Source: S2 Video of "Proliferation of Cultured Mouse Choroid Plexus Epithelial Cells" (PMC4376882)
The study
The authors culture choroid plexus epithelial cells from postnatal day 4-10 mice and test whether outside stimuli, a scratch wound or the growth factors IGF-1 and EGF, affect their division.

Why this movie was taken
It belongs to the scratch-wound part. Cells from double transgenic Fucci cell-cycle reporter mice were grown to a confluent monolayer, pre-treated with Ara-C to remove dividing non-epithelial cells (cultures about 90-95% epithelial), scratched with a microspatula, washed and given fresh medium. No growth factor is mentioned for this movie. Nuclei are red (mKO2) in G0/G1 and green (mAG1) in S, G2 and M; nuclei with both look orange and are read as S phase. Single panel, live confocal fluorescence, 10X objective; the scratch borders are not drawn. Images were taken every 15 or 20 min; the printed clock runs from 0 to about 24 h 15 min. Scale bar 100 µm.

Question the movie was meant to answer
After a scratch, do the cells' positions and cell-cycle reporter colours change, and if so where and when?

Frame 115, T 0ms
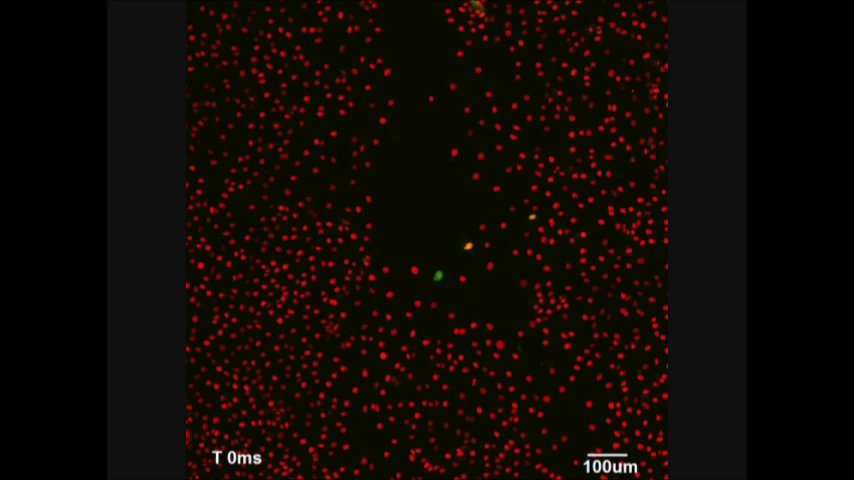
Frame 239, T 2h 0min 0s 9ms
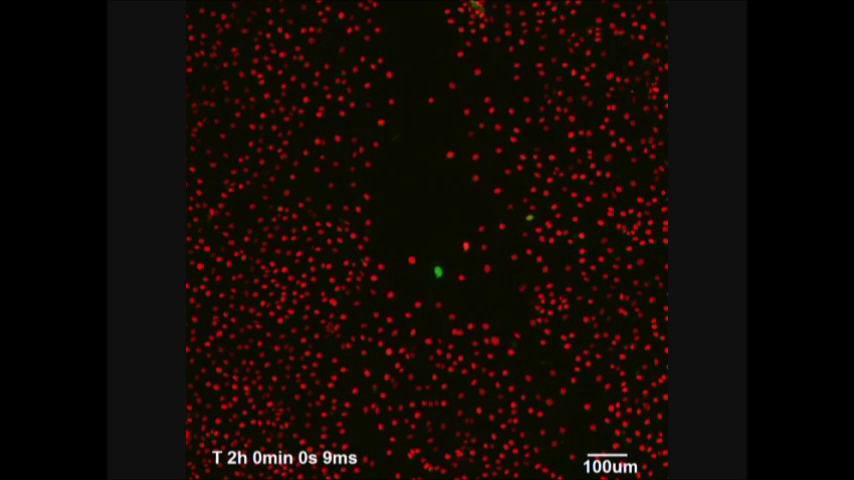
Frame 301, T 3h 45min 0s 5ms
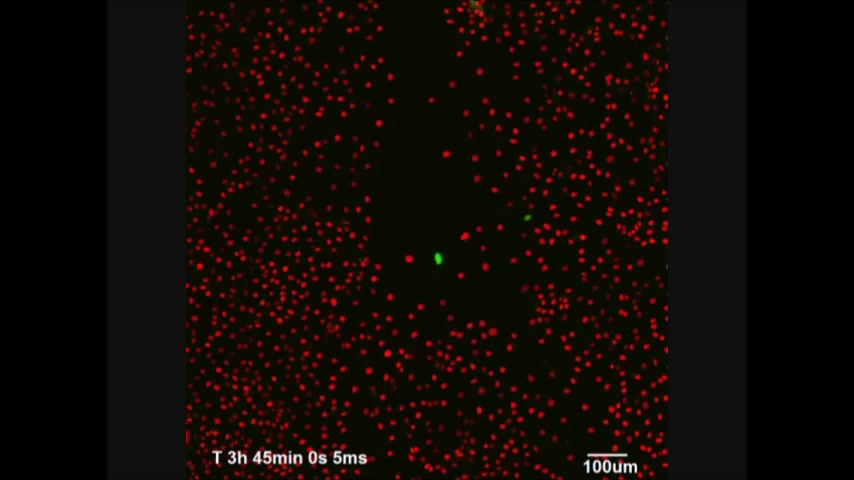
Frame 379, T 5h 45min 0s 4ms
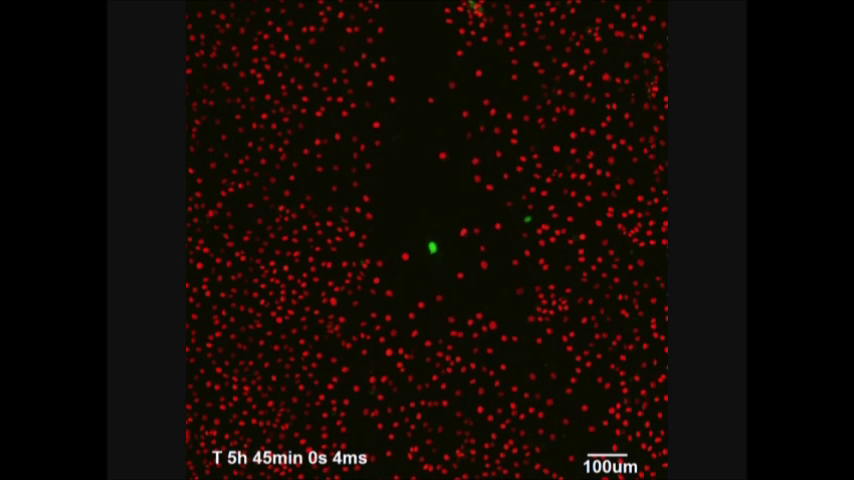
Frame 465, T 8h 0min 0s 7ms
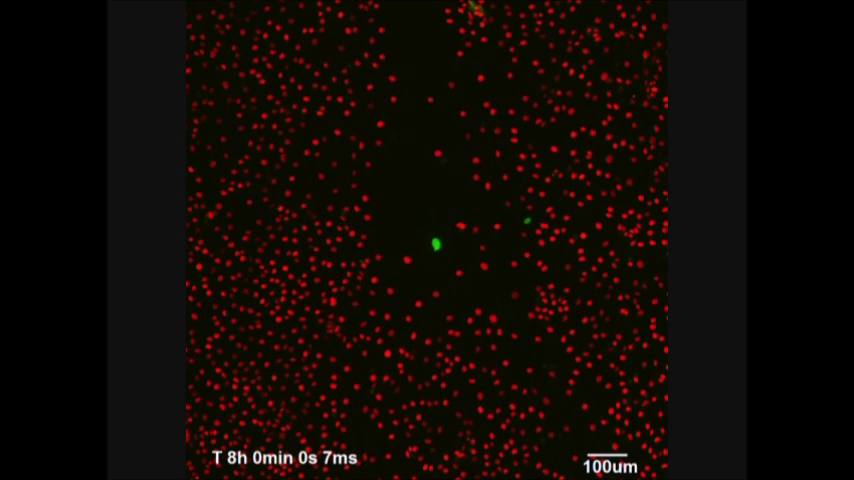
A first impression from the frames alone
A double-positive nucleus loses mAG1 instead of mKO2, against the normal S-phase order. Seen: the cell begins bright in both reporters and, within about 3 to 4 h, shows essentially mKO2 alone, while the other double-positive cell does the expected opposite. Established: in normal S phase mKO2 falls while mAG1 persists. Inference: APC/C may have been inactivated and then reactivated, a reversal of early commitment triggered by scratching or Ara-C; less likely, residual geminin reporter from an earlier mitosis or mitotic skip, or overlap of two signals. It questions reading every double-positive nucleus in a still image as S phase.

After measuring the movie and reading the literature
One orange nucleus turns red without dividing
In one wounded culture, one of the three nuclei that carried both the red and the green cell-cycle markers lost its green within about two hours, kept its red and was not seen to divide, while the other two lost red as expected; why it did so was not tested.

What could not be tested comes first. The cell's history before time zero, its DNA content, its identity and any effect of scratch or Ara-C are not available in these files. One cell is the whole sample for the claim.

The observation is real. Of three double-positive nuclei tracked in this movie, one (A) loses green and keeps red; B and D lose red. A's green is flat for the first 15-30 minutes, then falls to nothing by about 2 h 15 min, with red essentially unchanged. Green does not return and no division is seen to the end. Both colours share one notched outline (correlation 0.97) and nothing green moves away. In the same images other green nuclei hold or brighten, so global bleaching, focus and scaling fail as explanations.

The meaning is less secure. The geminin reporter is destroyed by the ubiquitin ligase APC/C (established), so its loss suggests renewed APC/C activity (inference). Cell B gives one real mitosis for comparison: green spreads through a rounded cell, vanishes, and a faint red pair appears hours later. A shows none of this. Published FUCCI cells can collapse from damaged G2 to a tetraploid G1-like state, losing geminin over more than four hours instead of about 30 minutes; cells losing CDK4/6 signalling can also exit after commitment. A large nucleus (66-70 px against a median of 27) and earlier Ara-C would allow such an exit.

Several measurements go against it. A's loss takes about 1.5 h, nearer to 30 minutes than to four hours. A was fully red before green fell, whereas red should follow. About 15% of its green at the start lies outside the nucleus, and phase-bright material lies beside it, which fits an odd or damaged cell. In S5, 0 of 5 double-positive tracks reverted. S4 and S7 had no double-positive nucleus to test. S6 has unresolved candidates.

Cell C, green only, also fades without visible rounding, over about 2.5 h, before a faint red patch appears. I could not see the red pair that the paper's legend describes, but the signal is faint and tracking was broken, so this is weak support.

The first reader is right on the fact and partly supported on the meaning. Fig 2A shows the orange cell unmarked, and the passages read do not discuss it. S1 Fig was not opened. At most this one cell cautions against scoring every orange nucleus as S phase; it gives no rate and no cause.

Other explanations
(1) Leftover green from an unfilmed mitosis, failed cytokinesis or slippage: about 25%. For: large notched nucleus, start not filmed. Against: green is flat for the first 15-30 min, no orange sister; after green loss B stays dark for about 6 h and C for about 1.5 h before red returns, unlike A with full red and full green together. Untestable without earlier frames.
(2) Stromal, macrophage or damaged wound-edge cell with abnormal reporter turnover: about 20%. For: phase-bright material and sharp edges beside the nucleus, green outside the nucleus; cultures are only 90-95% epithelial. Against: it stays motile and bright red for 24 h. No identity marker.
(3) Two overlapping cells: under 3%; correlation 0.97, nothing separates. No z-stack.
(4) Bleaching, focus, compression, scaling: under 2%; other green nuclei hold or rise in the same images.

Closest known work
Nearest opened: PMC12316910 (passages): RPE1 FUCCI cells with G2 DNA damage or Nutlin lose geminin slowly, gain Cdt1 and become G1-like tetraploid cells without mitosis. Same: geminin loss without division. Differs: defined damage in a human line, Cdt1 accumulates with the collapse, over 4 h. What is left as new: one primary mouse choroid plexus culture cell with full Cdt1 reporter before and throughout a 1.5 h geminin loss; no ploidy or p21.
PMC10338338 (opened, passages): MCF-10A cells past APC/C inactivation exit to a G0-like state without dividing after loss of mitogen or CDK4/6 signalling. Same: exit after commitment. Differs: inhibitors, CDK2 and APC sensors.
Abstract only, not opened: PMC12488482 (transient APC/C inactivation in cell-cycle entry, a possible fit to a bright red cell); PMC12871375, PMC11021458 (p21-driven G2 exit; damage-driven endoreplication).

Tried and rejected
First crops were off target. First tracks of B, C and D started at wrong coordinates, were discarded and redone. Global bleaching, focus, scaling, overlap and separation tested and rejected. Search for reverting double-positive nuclei: 0 of 5 in S5, with the same detector finding normal red-to-green cases there. S6 candidates left unresolved. Mechanism, cause, ploidy and cell type: not testable here.

